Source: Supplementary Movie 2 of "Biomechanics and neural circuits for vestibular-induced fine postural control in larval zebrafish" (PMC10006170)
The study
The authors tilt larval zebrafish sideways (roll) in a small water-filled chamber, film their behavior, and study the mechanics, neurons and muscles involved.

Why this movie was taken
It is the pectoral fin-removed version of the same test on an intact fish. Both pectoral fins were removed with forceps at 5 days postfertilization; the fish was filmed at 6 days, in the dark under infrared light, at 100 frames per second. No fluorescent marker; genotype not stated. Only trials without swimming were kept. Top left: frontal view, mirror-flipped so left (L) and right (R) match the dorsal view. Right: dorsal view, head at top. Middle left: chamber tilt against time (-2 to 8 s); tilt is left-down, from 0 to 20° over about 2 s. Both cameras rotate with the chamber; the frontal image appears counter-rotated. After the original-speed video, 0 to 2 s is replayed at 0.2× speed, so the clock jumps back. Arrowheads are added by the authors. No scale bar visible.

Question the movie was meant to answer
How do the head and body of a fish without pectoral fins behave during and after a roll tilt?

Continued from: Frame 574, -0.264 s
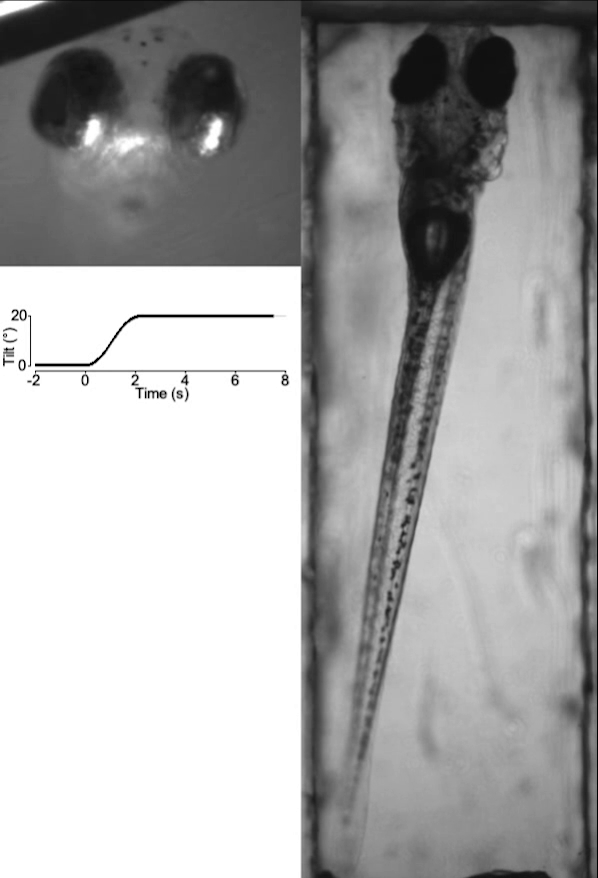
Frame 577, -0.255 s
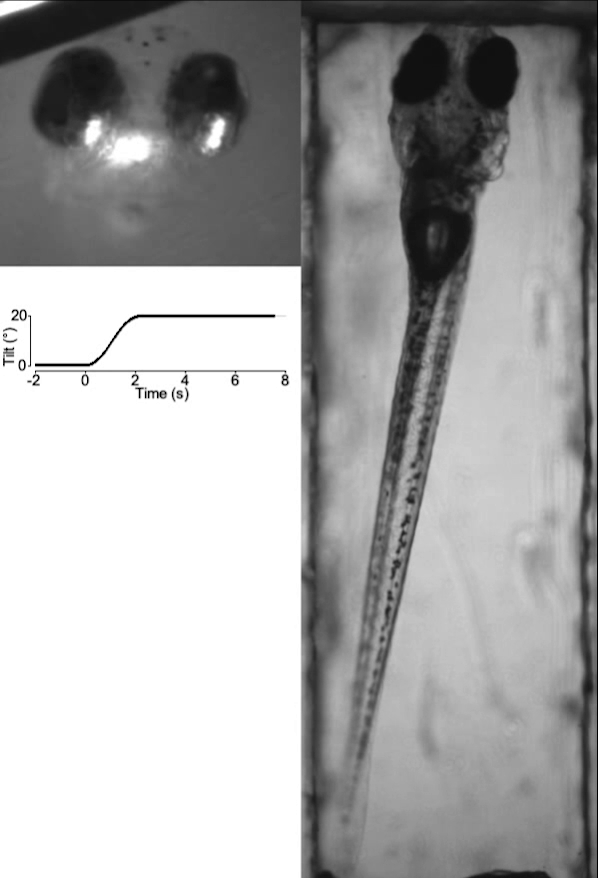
The larva carries through the breathing stroke whose onset showed near 7.55 s on the movie's clock, and stays righted as it does so. Within about 0.05 s the underside of the head flares to near full brightness while the left gill region swells outward, the pairing seen in most strokes since the chamber stopped. This repeated pairing supports the gill cover moving with the jaw or throat floor. The right gill outline also edges outward, but so does the right eye, so a small head shift could explain that side.

Since about 4.1 s the strokes have averaged a little over two per second, probably paced by a brainstem breathing circuit.

The eyes move very slightly rightward while the swim bladder and tail stay put, again fitting head recoil. No trunk bend appears, and the left eye stays turned forward, so breathing goes on without upsetting posture.

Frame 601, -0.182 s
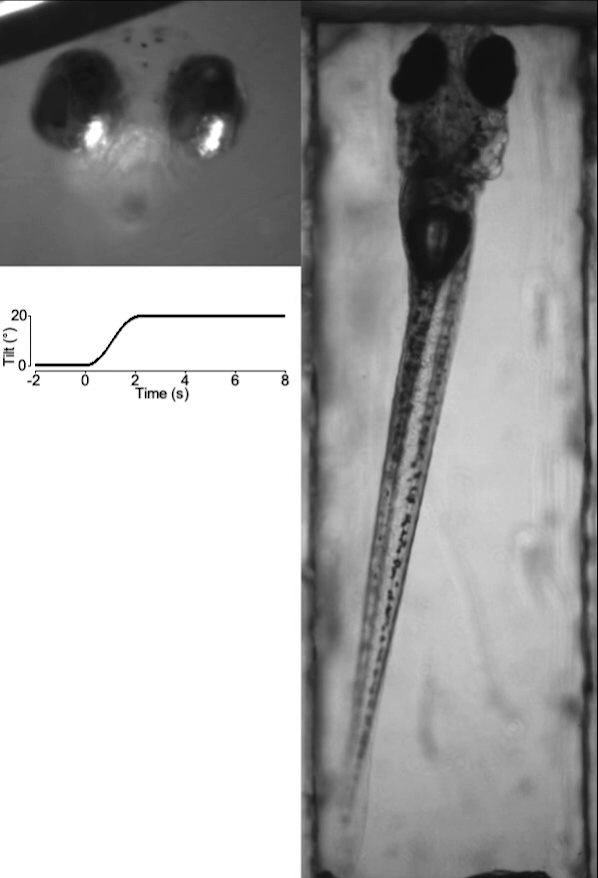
The larva finishes its last visible breathing stroke still righted, as the original-speed recording ends at 8 s on the movie's clock. The underside of the head stays bright until about 7.65 s, dims most over the next 0.1 s, then fades slowly, while the left gill outline draws inward. This inward return fits the gill cover taking part in the stroke. No new flash comes by 8 s, but only about 0.45 s has passed since the last onset, within the spacing of earlier strokes, so this says nothing about a change in the breathing rhythm.

The head moves very slightly back leftward while the swim bladder and tail stay put, reversing the shift at stroke onset, as recoil would. The left eye has kept most of its turn for about two seconds, while the right eye has long since drifted nearly back.

The eyes remain nearly level and the trunk straight at 20° of chamber tilt, with the head still a few degrees left of its resting line. In this trial, the larva has therefore held its recovered posture for about five seconds without fins, swimming or the rightward bend that preceded recovery. Weak tonic muscle activity remains possible.

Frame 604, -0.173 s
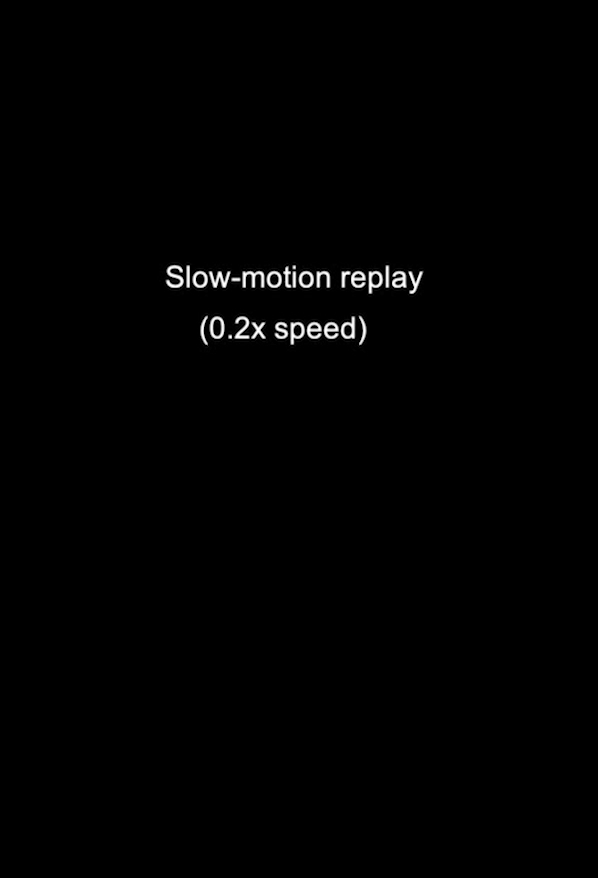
The larva is not visible here: a title card announces the slow-motion replay, so this interval adds nothing about its posture, breathing or gaze, and the last view still stands, with the fish righted at 8 s.

The replay returns to the first 2 s of the same tilt at one-fifth speed, so it can refine the timing of this response but cannot show that it repeats. What needs settling is the order of events. If utricular signals drive the trunk muscles, the head should roll left-down first, the body should then bend near the swim bladder, and the roll should stop growing or reverse after that. A bend that came before any head roll, or a reversal without a bend, would weaken the proposed righting couple. Final levelling, earlier placed at about 2.5–3 s, falls outside the replayed window.

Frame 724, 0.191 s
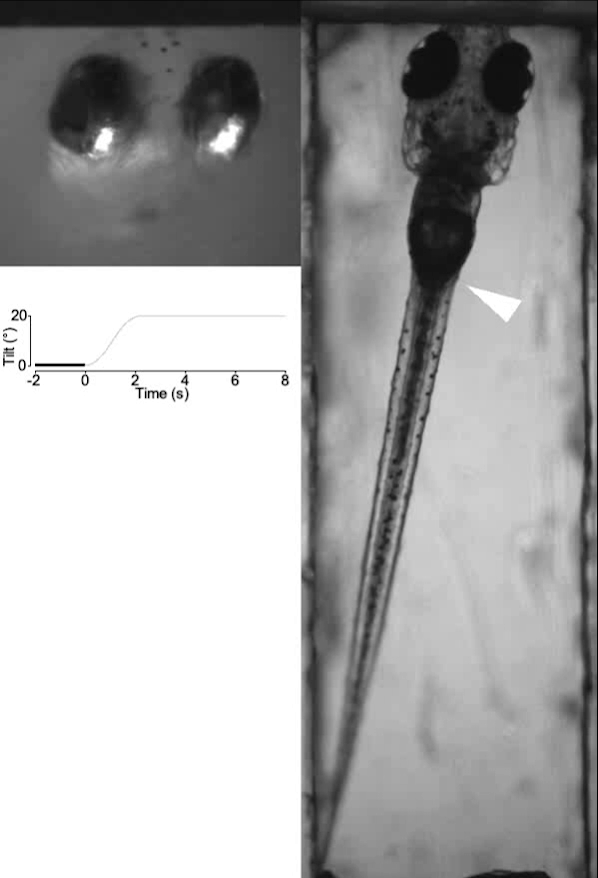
The larva is back at the moment of tilt onset, with its muscles showing no visible righting action yet. The movie's own trace reads about 0 s, so this is the start of the same response seen again, not a change after 8 s. The eyes are almost level from the front, and the head, swim bladder and tail lie nearly in line, set obliquely toward the left wall. The fish therefore enters the tilt upright and essentially unbent, so the later rightward bend is unlikely to be a posture it already held.

At this instant the utricles should be signalling little roll error, and any tonic trunk activity is too weak or too balanced to curve the body visibly. The authors' arrowhead marks the right side just behind the swim bladder, close to where the shallow bend was described earlier. Flexion there, on what will become the raised side, would fit right-sided trunk muscle. Its timing relative to head roll is still to be seen.

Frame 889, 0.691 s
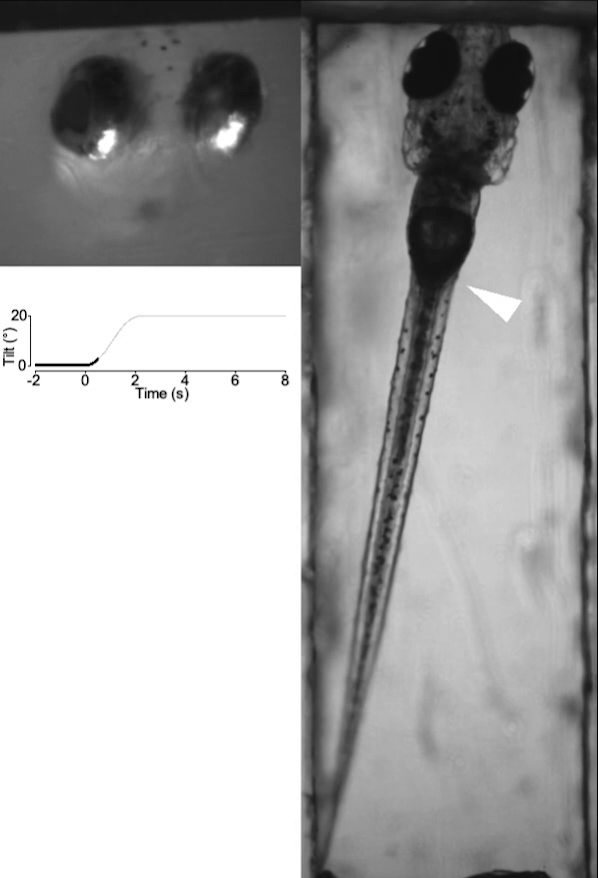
The larva is beginning to roll left-down with the chamber, before any visible trunk response. From 0 to 0.5 s on the movie's clock, the chamber reaches about 3°, and the left eye drops slightly relative to the right by roughly that angle. From above, the head, swim bladder and tail stay in line, with no flexion at the arrowhead. At this resolution, roll therefore precedes bending, as expected if the utricles sense the error first. They are presumably signalling already, but the descending drive to trunk muscle is still too weak to curve the body.

Probable breathing continues through the tilt. The underside of the head fades until about 0.25 s, then brightens abruptly by about 0.33 s and fades again. A dark patch low on the head rises slightly with each fade and drops with the flash. If it marks the throat floor, the flash accompanies a quick lowering that expands the mouth cavity, followed by a slower lift.

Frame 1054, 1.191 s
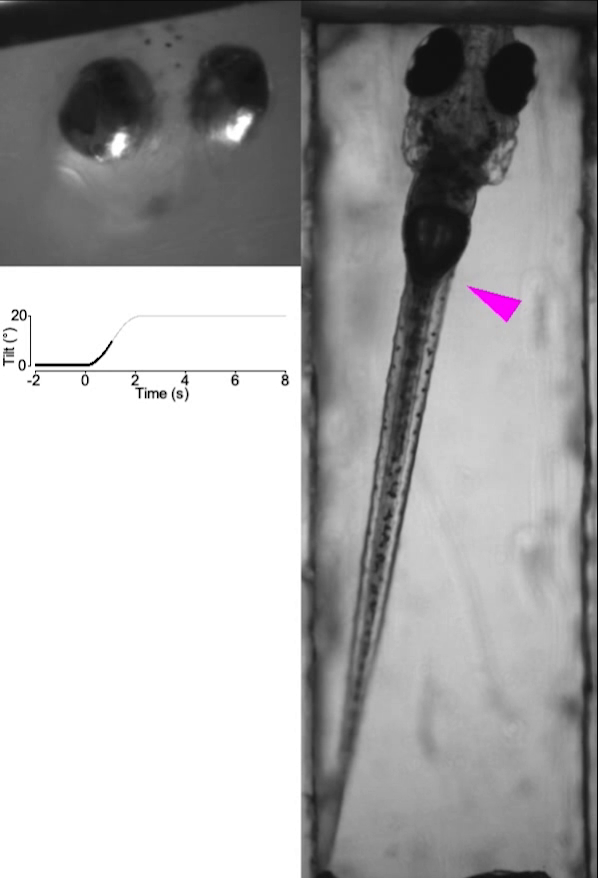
The larva starts to bend its body near the swim bladder after its head has begun rolling left-down, which is the order expected if sensed tilt drives the correction. From about 0.55 to 1.1 s on the movie's clock, the chamber goes from about 3° to nearly 10°. From roughly 0.8 s, the swim bladder moves slightly left while the head moves and turns slightly right and the tail tip edges right, so the body curves toward its raised right side. The authors' arrowhead changes near 0.9 s. Opposite shifts along the body argue against drift, although relative roll may add a little.

Right-sided trunk muscle probably contracts under descending vestibular drive, carrying the buoyant bladder over the lowered side. The head still rolls, reaching about 6° from its resting angle, so it has begun to lag the chamber by a few degrees, but it has not yet reversed.

Another probable breathing stroke begins near 0.65 s, about a third of a second after the last, so breathing continues as the bend begins.

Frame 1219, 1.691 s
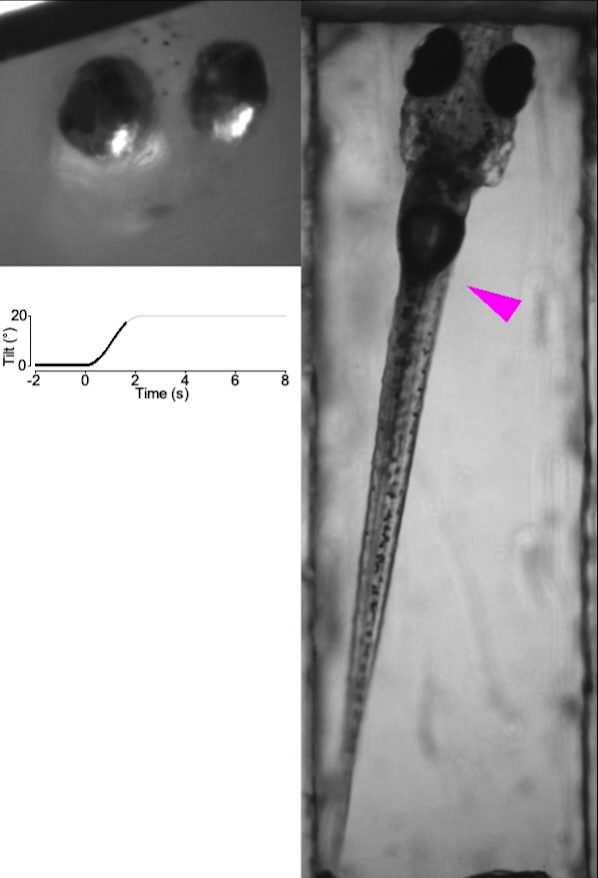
The larva slows and then stops its left-down roll as its bend deepens, the result expected if the bend produces a righting torque. From about 1.1 to 1.65 s on the movie's clock, the chamber goes from about 10° to 17°, yet the line between the eyes tilts only from about 6° to a peak of 7–8° near 1.5–1.6 s, measured from its resting angle. The head therefore comes to lag by nearly 10°, without clearly returning toward level.

The swim bladder moves gradually further left and the tail end moves right, while the head turns only slightly further right, so curvature toward the raised side has grown. Rolling relative to the chamber would also carry the ventral bladder left in this view, and the trunk pigment does turn that way, so not all of the shift is bending. Right-sided trunk muscle probably keeps contracting under descending utricular drive, balancing the tilting torque. Water lagging behind the walls might also slow the roll.

Probable breathing strokes fall near 1.2 and 1.6 s, the first after an unusually long gap of about half a second.

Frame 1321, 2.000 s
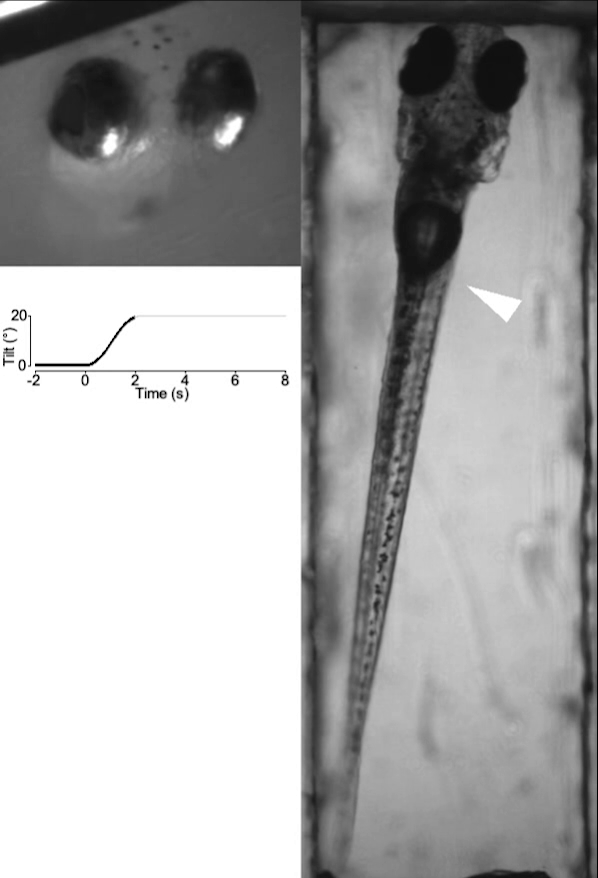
The larva rolls back toward upright, and its bend starts to ease only afterwards, before levelling is complete. From about 1.65 to 2.0 s on the movie's clock, the chamber slows as it nears 20°, while the line between the eyes goes from about 7° to 5° from its resting angle. This change is small, but it points the right way and widens the head's lag behind the chamber to about 14°.

From above, the head stays turned right until nearly 1.9 s, then begins to swing back leftward as the tail end moves right, partly a swing of the whole body. The bladder stays offset to the left, though relative roll contributes to that. The authors' arrowhead reverts near 1.7 s, probably marking the end of the clear bend.

The replay therefore shows roll, then bend, then arrest and early reversal, with the bend outlasting the reversal, which supports a righting couple without proving it. Right-sided trunk muscle probably relaxes while some tilt remains, so its descending drive may follow tilt velocity as well as angle.

The underside of the head dims as the last breathing stroke ends.

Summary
A larva at rest must balance buoyancy from its swim bladder against its weight. In other work, the utricles sense gravity, and brainstem vestibular neurons and the nucleus of the medial longitudinal fasciculus are recruited as rolled larvae right themselves [PMC10151581]. Here, on the movie's clock, the finless larva was nearly upright and straight before 0 s. It then rolled left-down with the chamber, and a shallow bend toward its raised right side began near the swim bladder at about 0.8 s. The bend reached about 5° while head roll stopped at about 7–8° near 1.5–1.6 s, although the chamber continued to 20°. The roll then began to reverse, and the bend began easing near 1.9 s. The eyes were nearly level by about 2.5–3 s with the trunk nearly straight, and this posture lasted until 8 s without a swim stroke. The head ended a few degrees left of its resting line. Right-sided trunk muscle probably shifted the buoyant bladder toward the lowered side, forming a righting couple with gravity. Probable breathing ran throughout, before the tilt as well as after.

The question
The movie clearly answers how this fish behaved. Without pectoral fins, its head rolled only partly with the chamber, its body bent briefly toward the raised side, and its head returned nearly to level and stayed there. The slow replay from 0.5 to 2 s shows roll preceding the bend, then arrest and early reversal. The normal-speed views from about 2.5 to 8 s, such as those at 5.0 and 7.1 s, show the held posture. The intact fish in the companion movie goes through the same sequence, with a similar peak head roll and rightward bend. Mechanism is answered only partly: no neuron, muscle activity or force is visible, relative roll exaggerates the apparent bladder shift, and one trial of each kind cannot show that fins contribute nothing.

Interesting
1. The bend starts easing while 5–6° of head roll remains, and the head then turns past its resting line to the left as the eye line passes slightly to right-down. Descending drive may follow tilt velocity as well as angle, and a small counter-bend may check overshoot. I am moderately sure of the timing, less sure of the counter-bend, because the changed viewing angle contributes. Tilts of varied speed with calcium imaging of vestibulospinal and reticulospinal neurons would test this.

2. Both eyes jump about 8–10° rightward near 5.9 s. The left eye keeps most of the turn for two seconds, but the right eye drifts back by more than half within 0.3 s. I am confident of the saccade, less so of the right eye's exact angle. Earlier changes in how the eyes look follow the head's own turn, so they need no opposite saccade. Tracking both eyes with and without tilt would show whether righting influences gaze.

3. Flashes beneath the head, often with gill bulging, recur at about 0.4 s intervals before the tilt, 0.3–0.6 s during it, and 0.4–0.55 s afterwards. Buccal pumping is likely, with no gross change of pace with tilt in this trial. Ventral high-speed imaging during changes in oxygen and tilt could test both.

